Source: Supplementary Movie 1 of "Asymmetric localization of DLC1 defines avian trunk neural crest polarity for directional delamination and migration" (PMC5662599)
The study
The authors use chick embryos and cultured neural tube explants to ask how trunk neural crest cells acquire front-back polarity as they leave the neural tube and migrate, and what part the small GTPase RHOA and its regulators play.

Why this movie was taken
It is part of the basic description of RHOA activity in living, otherwise unmanipulated cells, before any gene is perturbed. Chick neural tubes were electroporated with a single-chain FRET biosensor for RHOA, explanted onto fibronectin-coated dishes and imaged by confocal microscopy as cells emigrated. One cell is shown. Colour is the processed FRET/CFP ratio, a readout of active RHOA rather than protein amount; warmer colours (yellow, red) presumably mean higher activity, as no colour key is visible in the two frames seen. Printed labels mark front, back and migration direction; added arrows and arrowheads are annotations. Frames are 38 s apart, for 1862 s (about 31 min). The scale bar is 50 µm in the matching figure; its value is not printed here.

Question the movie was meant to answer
How is RHOA activity distributed within a migrating neural crest cell, and does this change over time?

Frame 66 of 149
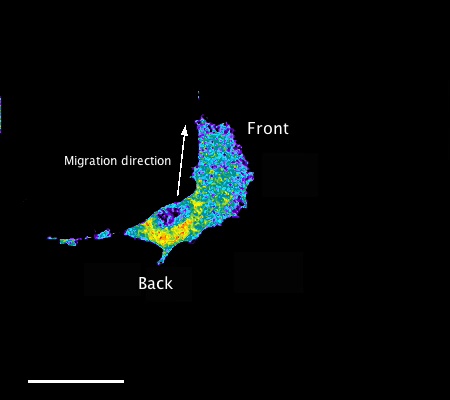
This is a trunk neural crest cell that has left the epithelial neural tube and is crawling over fibronectin. Such cells generally advance by Rac-driven actin polymerisation in a broad lamellipodium, while GTP-bound RHOA, acting through ROCK and formins, promotes myosin contraction and stress fibres that pull the cell body forward and detach the rear. GEFs load RHOA with GTP and GAPs switch it off, so where these regulators act can set the cell's front and back. The single-chain biosensor reports that balance as a FRET/CFP ratio, and the movie asks whether the pattern persists as the cell moves.

Here the cell is already polarised. It spreads a wide, ragged-edged lamella toward the labelled front, where RHOA activity is low to intermediate and lowest along the margin. Activity is highest in the cell body at the back, curving around a low-ratio oval that is probably the nucleus, and falls off gradually into the lamella. The rear tapers into a short spur and a thin, broken-looking strand, probably a trailing process still attached to the substrate. The pattern fits rear contractility, although the ratio does not measure force, and noise in the thin margin could exaggerate the low values there.

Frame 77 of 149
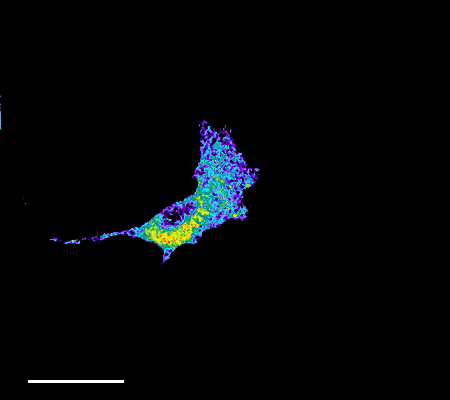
The cell keeps its RHOA polarity while remodelling its front. The movie holds its first time point through frame 76, so only 38 s separate this frame from the last one described. Active RHOA stays concentrated in the rear cell body, curving behind the probable nucleus, but so short an interval cannot tell sustained activation from a brief pulse. The ratio has fallen by a similar amount in the lamella, the nuclear area and the rear body, so the front-back contrast is almost unchanged. A drop shared by the whole cell within one step is more likely an acquisition or display change than local GAP activity at the front. Black is also the bottom of the ratio scale, so the dark patches in the lamella could be very low ratio or missing signal.

The leading tip has not advanced and has even withdrawn by about 2 µm. Instead, the outer flank of the lamella has reshaped into two small lobes with an indentation between them, probably local protrusion beside retraction. Small higher-ratio spots lie in these lobes, too few to call a RHOA pulse. The rear spur persists, probably still adherent. The trailing strand now joins the cell body almost continuously, so its earlier gaps were probably weak signal rather than breakage.

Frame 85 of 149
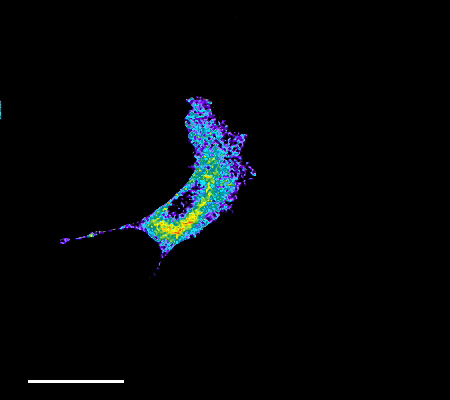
The cell resumes forward movement while keeping its RHOA polarity. It extends a narrow process at the leading tip that then broadens into a rounded lobe, a gain of roughly 12 µm in about 5 min. This probably reflects actin polymerisation stabilised by new fibronectin adhesions. The new front stays at low to intermediate ratio, so protrusion here does not need RHOA activity as high as in the cell body.

The nucleus and the high-RHOA region behind it also move forward, by roughly 3-6 µm, consistent with actomyosin pulling the body along. The active band now reaches almost 20 µm further along the nuclear flank into the base of the lamella, although the front's average ratio barely changes. This could mean local GEF activation, or simply thicker cytoplasm shifting forward.

The lower flank lobe retracts while small, low-ratio protrusions form further forward, narrowing the cell. At the rear, the trailing process is not simply passive: for two to three minutes it broadens and puts out short side branches, probably brief protrusion along its length, before thinning again to a strand whose tip is a few micrometres shorter. The rear spur draws out into a fine thread, probably a retraction fibre held by a remaining adhesion.

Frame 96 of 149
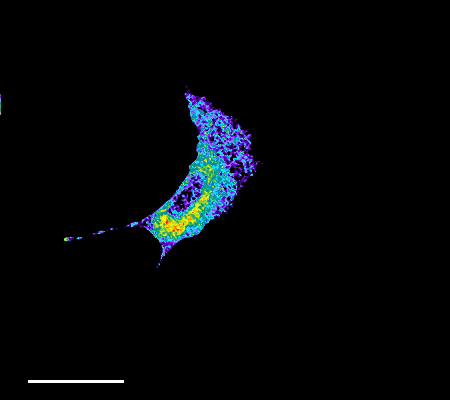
The cell switches on RHOA briefly in a strip of its front, then switches it off again while its rear activity persists. The active strip, some 15-20 µm long, appears along the inner edge of the leading lobe, marked by the arrowhead, as a bulge formed there one step earlier draws back by 2-4 µm, leaving a thin tip ahead of it. A local GEF probably loaded RHOA there to drive actomyosin retraction or bundle edge actin, and GAPs then cleared it. Frames 86-94 repeat a single time point; the strip is absent 38 s before and nearly gone 38 s after. The pulse therefore lasted less than 76 s and may have been much shorter. In fibroblasts, Rho GTPase activity at the leading edge also fluctuates over less than a minute and a few micrometres (PMC4766498). However, edge movement between FRET and CFP exposures could mimic part of it.

By the current frame the strip has returned to low-to-intermediate ratio. The outer flank has filled its indentation with a broad low-ratio lamella, shifting protrusion to that side. The nuclear-side band persists. Behind the cell, the spur's thread shortens and the trailing process thins, consistent with gradual rear release.

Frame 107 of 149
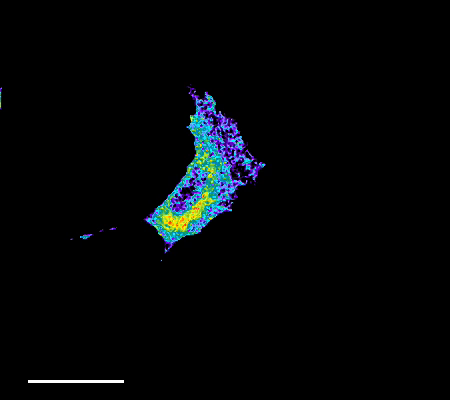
The cell fires a second brief RHOA pulse at its front, this time on the outer flank, and that flank then retracts. A focus a few micrometres across appears at the lamella margin, marked by an arrowhead, and its ratio is low again one step later, so it too lasted less than 76 s. The margin begins to withdraw with the pulse and loses about 3-5 µm overall. Just behind it, a pointed corner pushes out by about 4 µm in the step after the pulse, so retraction is local and sits beside new protrusion. This recurrence at another site strengthens the case for local RHOA cycling, perhaps driving actomyosin retraction of edges that have stopped protruding. Edge movement between the FRET and CFP exposures remains an alternative.

The inner edge bulges with a small higher-ratio spot that fades but does not vanish. The rear activity persists, and the nucleus and active band move forward by about 2-3 µm in the two minutes sampled, close to their earlier pace, so the body keeps translocating while the front remodels. Behind, the spur's thread shortens, and the trailing process dims while its swollen end shifts about 10 µm toward the body, probably as the process is drawn in; the dark gap need not be a break.

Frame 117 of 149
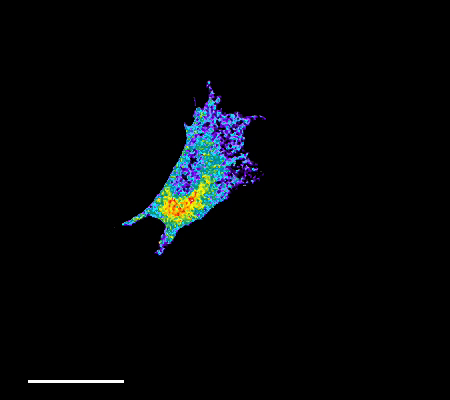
The cell hauls in its rear while RHOA activity there persists and rises modestly, with more of the highest-ratio signal behind the nucleus. The trailing process retracts by roughly 25 µm, thickening as it shortens and visibly rejoining the body, so the earlier dark gap was not a break. The nucleus moves about 10 µm forward and the active band about 6 µm, while the foremost tip reaches out several micrometres and then gives most of that back, so the body is catching up with territory already covered by the front. RHOA-driven actomyosin contraction with loss of rear adhesions would explain this, but the images cannot show whether rising RHOA causes the retraction or tension feeds back on RHOA.

The rear spur fills out while its tip stays nearly in place and the margin beside it becomes concave, suggesting that adhesion still holds. At the front, the inner edge straightens and the low-ratio outer lamella divides into two lobes, with thin processes extending from the forward edge. No pulse comparable to the previous two persists there.

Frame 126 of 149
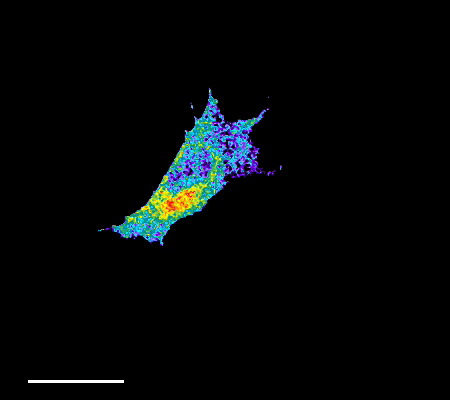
The cell pauses its advance and begins spreading at its own rear, while the strongest RHOA activity stays in place behind the nucleus. One of its two rear processes first lengthens by about 10 µm as a thin thread. Lamella-like cytoplasm then fills the concave gap between the two processes, while the other shortens by about 5 µm. This new rear sheet has a low-to-intermediate ratio, so the active zone does not reach the outer rear margin. Rac-driven actin growth could be spreading the sheet where RHOA is lower, or contraction could be pushing cytoplasm into it. Either way, high RHOA nearby does not prevent rear spreading, and rear release is not the steady process earlier notes suggested.

At the front, the leading tip withdraws by about 3 µm. The outer flank briefly extends a broad, low-ratio arm, which thins again, and the notch between its two lobes fills in. Ratio rises modestly along the straight inner edge, perhaps over contractile actin bundles, without a clear pulse.

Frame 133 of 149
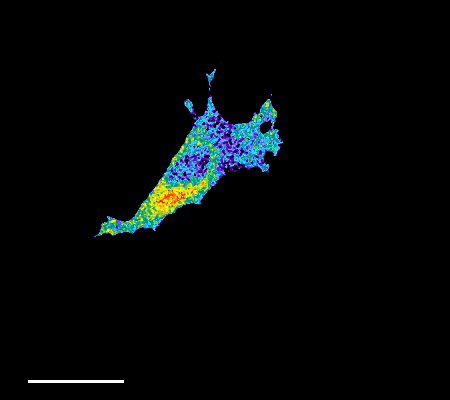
The cell undoes most of its rear spreading and puts its growth into the outer front, while active RHOA stays strongest behind a nearly stationary nucleus. The sheet between the two rear processes drains away and the shorter process withdraws by several micrometres. The longer process becomes a narrow tail with a swollen end, which first reaches about 7 µm further back, then shortens by about 4-5 µm. Ratio rises in the swelling as it shortens, ending with a small higher spot. This could reflect local RHOA activation driving tail contraction, or merely thickening, and the spot may be noise. The rear sheet was therefore a temporary reversal.

At the front, the thin outer arms are absorbed into a lamella that spreads outward by roughly 10 µm, probably by actin polymerisation. Its lobes close around an uncovered gap, and its ratio rises only to intermediate. From the leading tip, a thin process extends about 10 µm and fans out at its end, and a second forms beside it with a swollen tip, probably probing for adhesion. Two sites now compete as the front, which may explain why the body is not advancing.

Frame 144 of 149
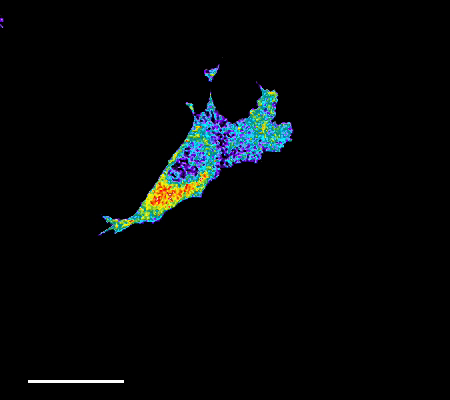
The cell fires two brief RHOA foci in quick succession in its outer lamella, while RHOA activity at the rear stays high. The first, 2-4 µm across, appears at the corner of the forward lobe, beside the strand bordering the uncovered gap, and is gone one step later. By then a second focus, about 4-5 µm across, has appeared at frame 143 where lamella has just filled the gap, and it too has largely faded by the current frame. Each lasted less than 76 s. The first corner had just pushed out and withdraws by about 3 µm after its focus, as at the earlier sites. The second lies inside lamella that is still growing: the lobes on either side have gained about 5 µm. RHOA may therefore pull in individual edges and also act where new lamella fuses or is reorganised between sites of Rac-driven growth, although edge movement between exposures could still mimic both foci.

The forward process keeps its fanned tip while its link becomes too faint to resolve, and its neighbour thins, leaving the outer flank as the more active front. Behind the nearly stationary nucleus, the extent of the highest-ratio zone fluctuates from step to step without a clear trend. The tail's swelling drains toward the body and leaves two fine threads, probably retraction fibres, as expected if contraction is emptying a tail still held by adhesions.

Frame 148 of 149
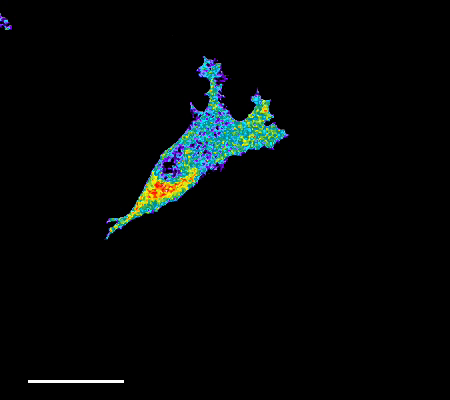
The cell shifts its growth back to the forward process while its outer front contracts, and active RHOA stays concentrated behind the nucleus. The forward process thickens steadily from a thread to a broad stalk with small side spikes, and its fanned tip roughly triples in area, so its faint link had not broken and the outer flank is no longer the more active front. Its apex first gains about 7 µm, then gives back about 3 µm as the tip broadens. Cytoplasm is probably flowing in behind a tip held by new adhesions, with fresh actin polymerisation along the stalk.

The outer lamella withdraws by about 3 µm at its tip and more along its sides, losing nearly a third of its area in about 2.5 min, and its ratio rises broadly to intermediate. Modest RHOA activation may be pulling it in, or it may simply thicken as it retracts. A weak spot flickers near the closed gap at frame 145, and a higher spot builds in the forward lobe over the last two steps.

The tail narrows and shortens by about 4 µm, with higher ratio reaching into its neck, consistent with contraction. The nucleus shifts several micrometres toward the inner flank rather than forward, so it gains little ground. RHOA polarity therefore outlasts repeated switches in where the cell protrudes.

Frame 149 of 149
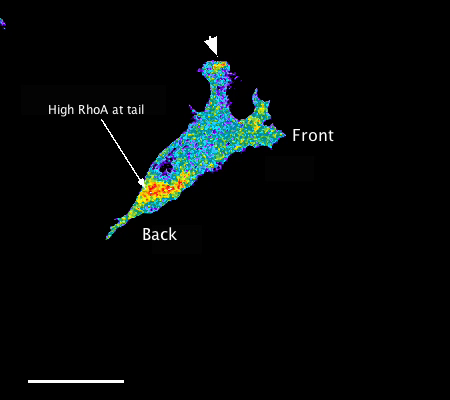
The cell switches on RHOA at the tip of its forward process, the fifth front focus in these notes, while activity behind the nucleus persists. The marked strip, roughly 7 µm wide, appears within about one time step at a margin that was low-ratio while the tip was enlarging. Local GEF loading probably turns it on, perhaps to restrain or reorganise the new edge. The margin becomes flat and its apex sits about 2 µm further back, continuing a withdrawal that began before the strip appeared, while the tip widens and gains about a fifth in area. RHOA activation here therefore accompanies sideways spreading as well as slight retraction, and is not shown to have started the retraction. The movie ends before RHOA switches off.

The stalk broadens to about 9 µm and absorbs its side spikes, as expected from actin growth and cytoplasmic inflow. The outer lamella shrinks further and stays at intermediate ratio, but its small higher spot fades. The tail's threads merge or one is lost, its tip holds, and its neck stays near intermediate ratio, so it gives little further support for the contraction I inferred there.

Overall, this cell combines sustained rear RHOA activity with brief, shifting activation at the front.

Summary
This trunk neural crest cell crawls on fibronectin while keeping its most active RHOA behind the nucleus and a changing, mostly lower-activity front. The sequence described runs from frame 66 (0 s) to frame 149 (1862 s) in 38 s steps. Frames 66-76, 86-94, 97-105 and 134-142 each hold one time point. Frames 2-51 show the same 50 time points without annotation, and the opening colour key runs from 1.0 to 1.8 with warm colours high.

From frames 66 to 117 (950 s), the front spreads and retracts by turns while the nucleus advances about 23 µm at a fairly steady 1.5 µm/min. The long trailing process is hauled in, mostly between frames 107 and 117. From frames 117 to 149, the nucleus makes little forward progress and late on shifts toward the inner flank. The rear spreads and then withdraws (126-133), and two front extensions compete until the end. Rear activity persists throughout and is somewhat stronger from frame 117. Brief front foci appear at frames 86-94, 97-105, 134-142, 143 and 149.

GEFs and GAPs probably set this pattern, with RHOA-driven actomyosin contracting the rear and Rac-driven actin extending the front. The movie reports none of these directly.

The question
The movie clearly answers the question for this one cell. Active RHOA is polarised, highest in the rear cell body behind the nucleus (ratio about 1.45, rising to about 1.5) and lower in the front (about 1.15-1.2). This zone persists and moves with the cell, although its extent and intensity vary.

At the front, RHOA changes in time and place. The first four foci are each strong in only one time point, so each lasted less than 76 s; the last is still on when the movie ends. Three limits remain:
- One cell cannot show how general this is, although cells exposed to SDF-1 in Supplementary Movies 2 and 7 also keep their highest ratio toward the rear for long periods.
- Edge movement between FRET and CFP exposures could mimic foci that appear in a single time point at moving edges.
- Ratio does not measure force, so cause and effect stay open.

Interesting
1. Peak activity lies beside the nucleus, not at the rear tip. The distal tail is usually lower (frames 117, 144, 149). RHOA may be activated near perinuclear actomyosin or membranes. I am confident of the position, but less so of its meaning, because thickness could contribute. Test with an inactive biosensor, a volume marker, and myosin and Golgi markers.

2. Most front foci accompany local retraction, but not all. The edge withdraws by 2-5 µm at the foci of frames 86-94, 97-105 and 134-142. In other cells, RHOA activity rises before or during edge retraction (PMC8942371, PMC10724141). The focus at frame 143 instead lies in growing lamella that has just closed a gap, and at frame 149 the tip spreads sideways after its apex had already begun to withdraw. RHOA may shape edges as well as withdraw them. I have moderate confidence in the foci and low confidence in this role. Test with faster, simultaneous two-channel imaging, edge tracking and local optogenetic activation of RHOA.

3. Strong rear activity does not guarantee that the nucleus advances. The nucleus stalls after frame 117 despite high rear RHOA, yet from about frame 128 the centre of the whole cell area moves about 14 µm forward as the front extends and the tail is drawn in. Carrying the nucleus forward may need one dominant, well-anchored front. I am sure of the stall, but the cause is a guess. Test with traction and adhesion imaging in many cells, and by using light-activated Rac to favour one front.

